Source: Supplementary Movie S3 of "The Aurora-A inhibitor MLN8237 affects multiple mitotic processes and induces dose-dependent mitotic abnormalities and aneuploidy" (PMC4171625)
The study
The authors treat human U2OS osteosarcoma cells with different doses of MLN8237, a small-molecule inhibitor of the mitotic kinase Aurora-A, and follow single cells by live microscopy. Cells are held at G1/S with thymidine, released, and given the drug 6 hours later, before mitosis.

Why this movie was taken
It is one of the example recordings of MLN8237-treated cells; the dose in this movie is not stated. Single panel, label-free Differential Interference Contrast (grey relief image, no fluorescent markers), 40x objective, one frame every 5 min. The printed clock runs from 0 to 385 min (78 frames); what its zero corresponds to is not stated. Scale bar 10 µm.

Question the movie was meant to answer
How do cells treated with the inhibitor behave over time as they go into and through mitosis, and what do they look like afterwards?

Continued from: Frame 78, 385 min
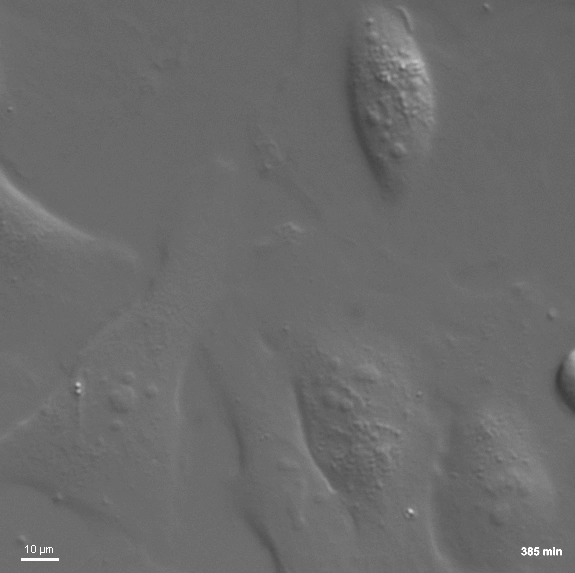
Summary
Aurora-A normally promotes centrosome maturation and bipolar spindle assembly. With MLN8237 present, two U2OS cells still enter mitosis: nucleoli blur by 24 min in the first and 145 min in the second, then each rounds up (by 35 and about 155 min). Cdk1 activity probably drives this, through RhoA tension and loss of adhesion. The first stays round for about 125 min and the second for about 80 min, against 20–30 min from rounding to cleavage in the study's vehicle-treated control movie, probably because unattached kinetochores keep the checkpoint on. Each then blebs (160 and 235–240 min) and forms lobes (165–169 and 245 min) that merge without lasting cleavage (by 174 and 249–254 min). Both respread as one body, the first from 180 min and the second through 254–320 min, as falling Cdk1 activity probably allows Rac-driven protrusion and new adhesion. At 385 min both are single, attached and interphase-like. A third cell, an interphase neighbour that retracts to the field's edge, rounds by 140 min and stays round for about 245 min; it is probably mitotic but mostly out of view. Other spread neighbours keep their nucleoli and are not seen entering mitosis.

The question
The movie answers largely for two cells. They enter mitosis, remain rounded about three to five times longer than the two controls, attempt an unstable cleavage, and return to interphase-like shape without daughters, whereas both controls split into two. Frames at 24–35 and 145–155 min show entry, 135 min the hold, 160–174 and 235–254 min the disorderly exit, and 180–210, 320 and 385 min the single, respread products. This matches the study's own description of Movie S3, probably this one: cells exiting mitosis without chromosome segregation. The same optics show a chromosome plate in the control cells but none here, which is suggestive only, since granules or a face-on plate could hide it. Tetraploidy is likely but not shown, as spindle, segregation and nuclear number are not visible. With two complete histories, no stated dose and two control cells, the movie cannot establish frequency, and cannot separate checkpoint slippage from failed cytokinesis.

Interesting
First, both cells form a furrow-like notch that vanishes within about 5–10 min. This could mean that equatorial RhoA starts but lacks a central spindle to sustain it. Aurora-A antibodies injected after chromosome alignment likewise let furrows form and then abort (PMC4685928), while MLN8237 can cause slippage with misplaced contractile filaments in survivin-overexpressing cells (PMC13042919). I am confident of the shape change, less so of the cause; imaging a RhoA-activity sensor with labelled tubulin and histone, with and without drug, would test it.

Second, the first cell spreads to about 60 µm by 249 min, then narrows into a spindle from about 284 min, while the second stays broad. This could be polarisation for migration or weakened adhesion after a longer mitosis. The contraction is clear, the explanation speculative; longer tracking with paxillin and myosin reporters, plus a death marker, would help.

Third, several smooth bodies appear in each respread cell and persist to the end, in the first cell within a granule-free zone partly enclosed by a faint border. They could be nucleoli in one large or lobed nucleus, or micronuclei; similar bodies appear in control daughters, which favours nucleoli. Their nuclear origin is likely, their identity uncertain; fixing the same cells for DNA, lamin and fibrillarin would decide.

